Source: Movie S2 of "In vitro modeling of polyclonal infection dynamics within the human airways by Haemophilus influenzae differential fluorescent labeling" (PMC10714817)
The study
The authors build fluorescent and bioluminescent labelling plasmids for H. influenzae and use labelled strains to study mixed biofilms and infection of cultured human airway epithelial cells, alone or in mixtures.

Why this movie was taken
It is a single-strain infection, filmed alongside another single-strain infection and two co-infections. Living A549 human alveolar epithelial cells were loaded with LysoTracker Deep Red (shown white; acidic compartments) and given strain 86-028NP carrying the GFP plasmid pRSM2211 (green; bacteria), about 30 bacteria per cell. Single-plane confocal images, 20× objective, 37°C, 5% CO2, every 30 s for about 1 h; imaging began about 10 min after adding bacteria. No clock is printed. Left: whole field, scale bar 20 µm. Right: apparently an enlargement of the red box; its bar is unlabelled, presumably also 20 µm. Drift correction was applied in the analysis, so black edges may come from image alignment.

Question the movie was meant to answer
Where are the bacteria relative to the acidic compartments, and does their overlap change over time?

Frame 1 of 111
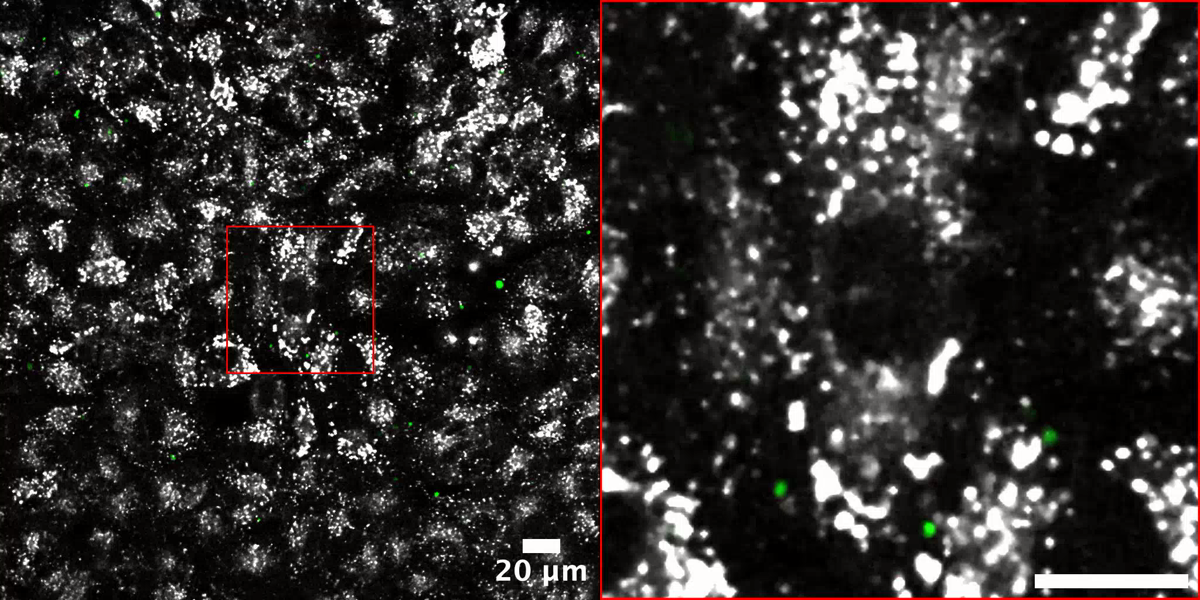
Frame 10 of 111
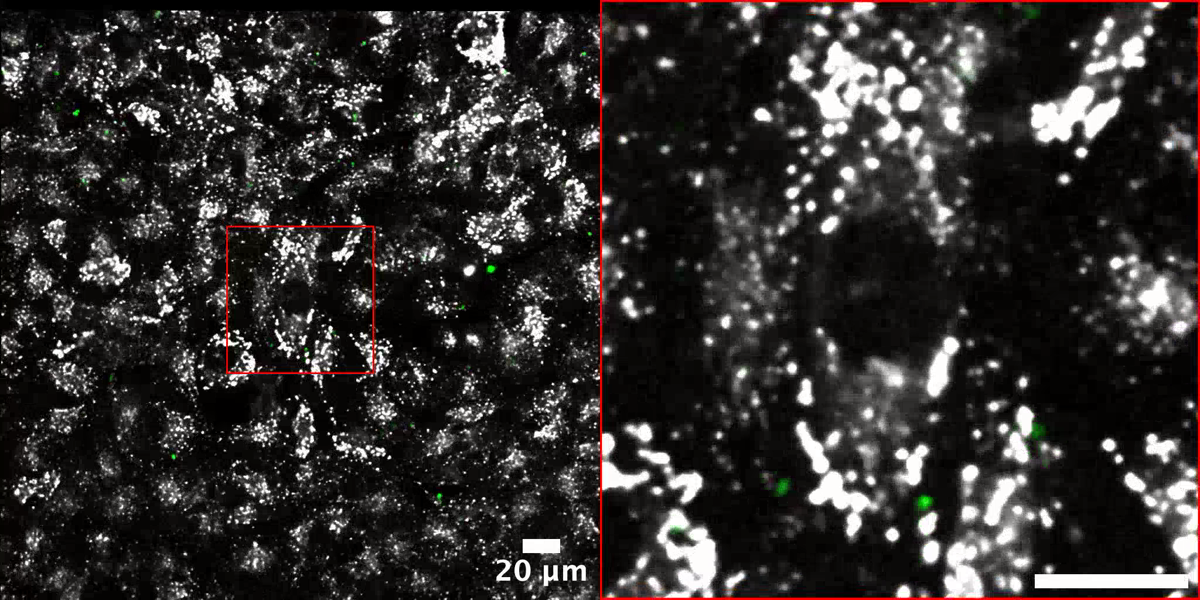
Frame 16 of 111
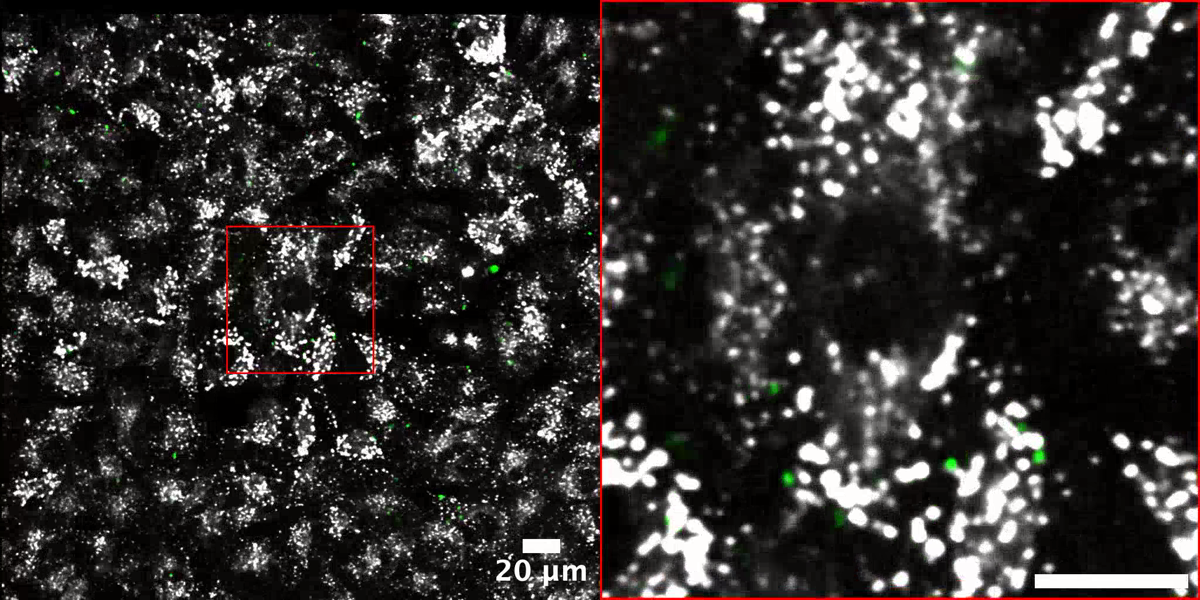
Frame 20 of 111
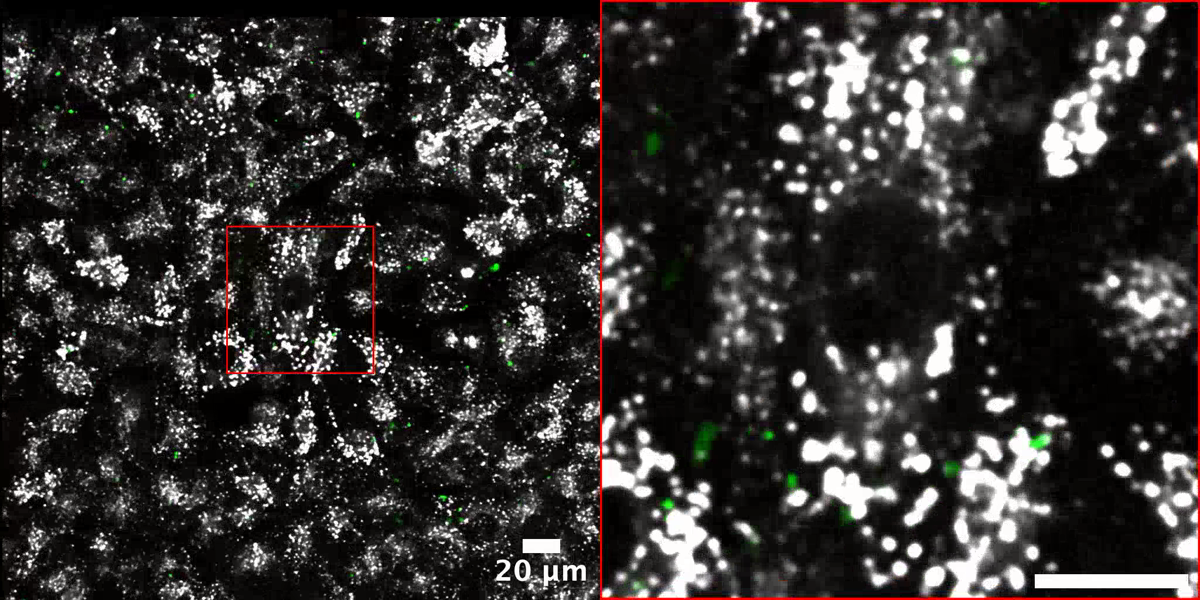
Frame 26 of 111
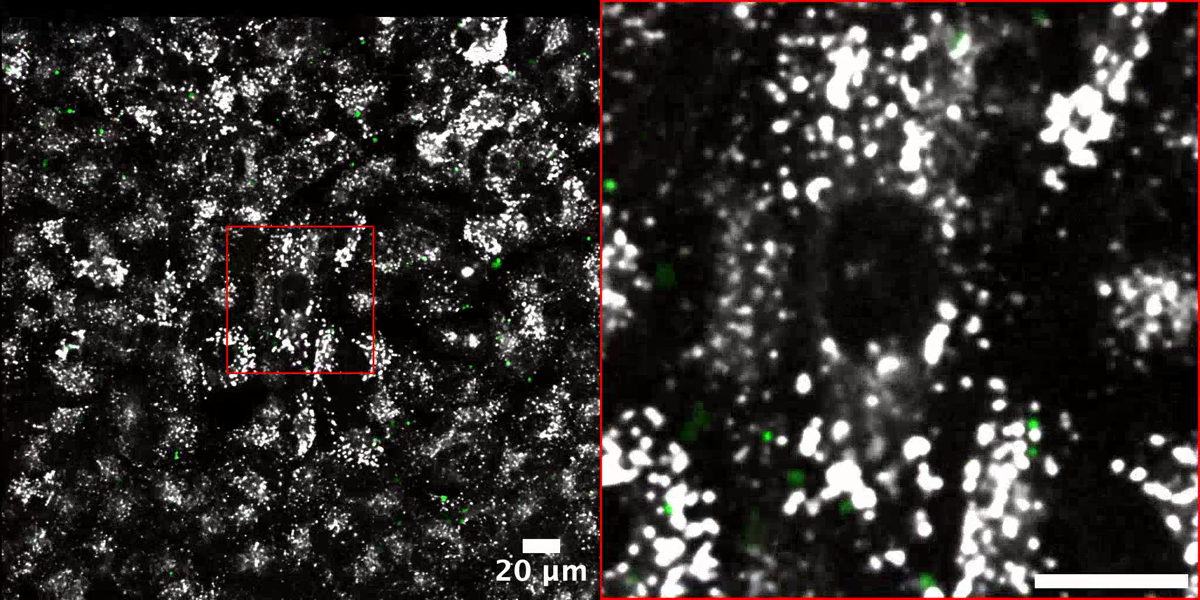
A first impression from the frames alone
Bacterial contact with acidic compartments rises from chance level to above chance, then levels off. By the summary's measurement, about 27% of GFP bodies touch LysoTracker signal early, against 30% expected by chance. This becomes about 47% against 30% in frames 76-90 and 41% against 26% near the end. A falling chance level with a lasting excess is not explained by more bacteria alone. Three mechanisms could cause it: vesicles recruited to bound bacteria, bacteria carried toward vesicle-rich regions, or bacteria gradually entering the same depth as the vesicles. It could also reflect dye taken up by the bacteria. These make different predictions for single tracks, so the population trend deserves a mechanism.

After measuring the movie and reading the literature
Bacteria's contact with acidic compartments modestly exceeds chance
In this movie the share of tracked Haemophilus bacteria touching the lung cells' acidic compartments goes from about the chance level in the first few minutes to modestly above it and then stays there, but the starting level depends on the cut-off and what causes the rise (entry into the cell, settling in depth, or dye uptake) could not be tested.

What could not be tested comes first. No movie has killed bacteria, beads, bafilomycin or depth information, so entry into an acidic compartment is not shown. One requested test, aligning bacteria to their arrival, partly went against the claim: 205 pooled new arrivals already exceed chance by 0.136 in their first frames and do not rise with age.

What is seen: the population pattern is there but fragile at its start. At LysoTracker >150, contact is 0.307 against 0.307 expected for 34 bodies in frames 1-15, 0.480 against 0.302 for 124 bodies at 76-90, and 0.424 against 0.270 for 134 bodies at the end. The early interval overlaps the later ones, the excess is already present by frames 16-30, and at >120 the early bodies are already above chance. The excess does rise at every GFP cut-off. Drift, repeated frames and false detections do not explain it, and simulated colour leak leaves this threshold nearly unchanged.

Within the same tracks, mean contact excess rises by 0.189 [0.109,0.272], n=115, and by 0.138 [0.055,0.219], n=98, after trimming both ends. S3 agrees (+0.077, n=313); S4 does not clearly (+0.047, interval touching zero). Of the 14 longest enlarged tracks, 10 end with more LysoTracker in the body and 4 with less; 3 of 7 dark ones become positive, and 1 of 7 positive ones becomes dark. One body can be followed by eye from plain green to white-centred.

What is inferred: this fits uptake into acidifying compartments. It also fits settling into the vesicle plane with loss over saturated vesicles, since dim bodies carry the excess, dye in the bacterium, or vesicles gathering beside it. Carriage over about 22 um is not supported, but finer site preference is possible, because arrival places were already often in contact.

The nearest paper is the source itself. It plots rising overlap (Fig. 5) and reads it as entry, without a chance level in the passages read. In this movie overlap follows GFP area (r=0.993), and the fraction of GFP on LysoTracker rises only 1.33-fold; in S3 it does not rise. So the published slope is here mostly accumulation of visible bacteria. NTHi in late endosomes is known. What remains new is the chance-corrected, per-bacterium view, a modest refinement.

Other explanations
1. Settling in depth plus detection selection (about 30%): bodies are first seen in clear spots or above the vesicles and are lost over saturated ones. For: excess in dim bodies; largest rise in tracks ending before the movie does, +0.285 [0.174,0.400], n=37. Against: rise survives trimming and mean GFP did not change there (-4.3 [-12.8,4.3]); tracks reaching the end still rise +0.119, barely [0.001,0.244], n=62. In S3 GFP fell in the trimmed tracks (-7.8 [-12.9,-2.7]).
2. Dye in the bacteria themselves (about 12%): fits centred, body-shaped signal. Against: most bodies in S3 stay dark, though S3 is displayed dimmer.
3. Vesicles recruited to external bacteria (about 8%): ring-minus-far brightness rises +5.7 [0.96,10.8] in trimmed tracks, n=97, which fits this too; the peak is centred rather than a surrounding ring, mildly against.
4. Carriage toward vesicle-rich regions (about 5%): brightness over about 22 um does not rise (-2.5 [-4.0,-1.0] trimmed), but the whole field also dims late, so the fall itself means little; preference at finer scale is not excluded (place already in contact before arrival, 0.411).
5. Video colour artefact or false detections alone: unlikely.

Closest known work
Nearest: PMC10714817 (opened): same movie, same rise in overlap, same reading as entry; left as new only the chance correction, the per-bacterium fraction and the track alignment. PMC6431623 (opened): NTHi with LAMP-1 late endosomes in pneumocytes, fixed cells, described as known. PMC3776860 (opened): LysoTracker-positive vacuoles with Pseudomonas in corneal cells, bafilomycin control, hours after infection. PMC3953203 (opened): internalized NTHi in membrane-bound compartment positive for endosomal antigens. PMC10167379 (opened): NTHi internalized in bronchial cells at 6 h; no LysoTracker passage found. PMC11731705 (abstract only): single-vacuole tracking of LC3 on M. tuberculosis vacuoles.

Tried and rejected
Contact at >90 and core brightness in the whole-field panel: inflated by video colour leak (core 62 vs 38 from the start). Pooled age alignment: no rise. Persistence of core signal: not decisive. Place before arrival / after loss: small differences in this movie (0.411 to 0.465; 0.594 to 0.504), S3 0.160 to 0.178 and 0.274 to 0.225, and in S4 contact after loss (0.404) exceeds that before (0.380). Red bodies: unusable display colour. One run returned nothing and was repeated as a check. Not run: number of whole-field tracks rising versus falling; pseudo-tracks under the same start and end selection; colour-leak simulation of the enlargement.

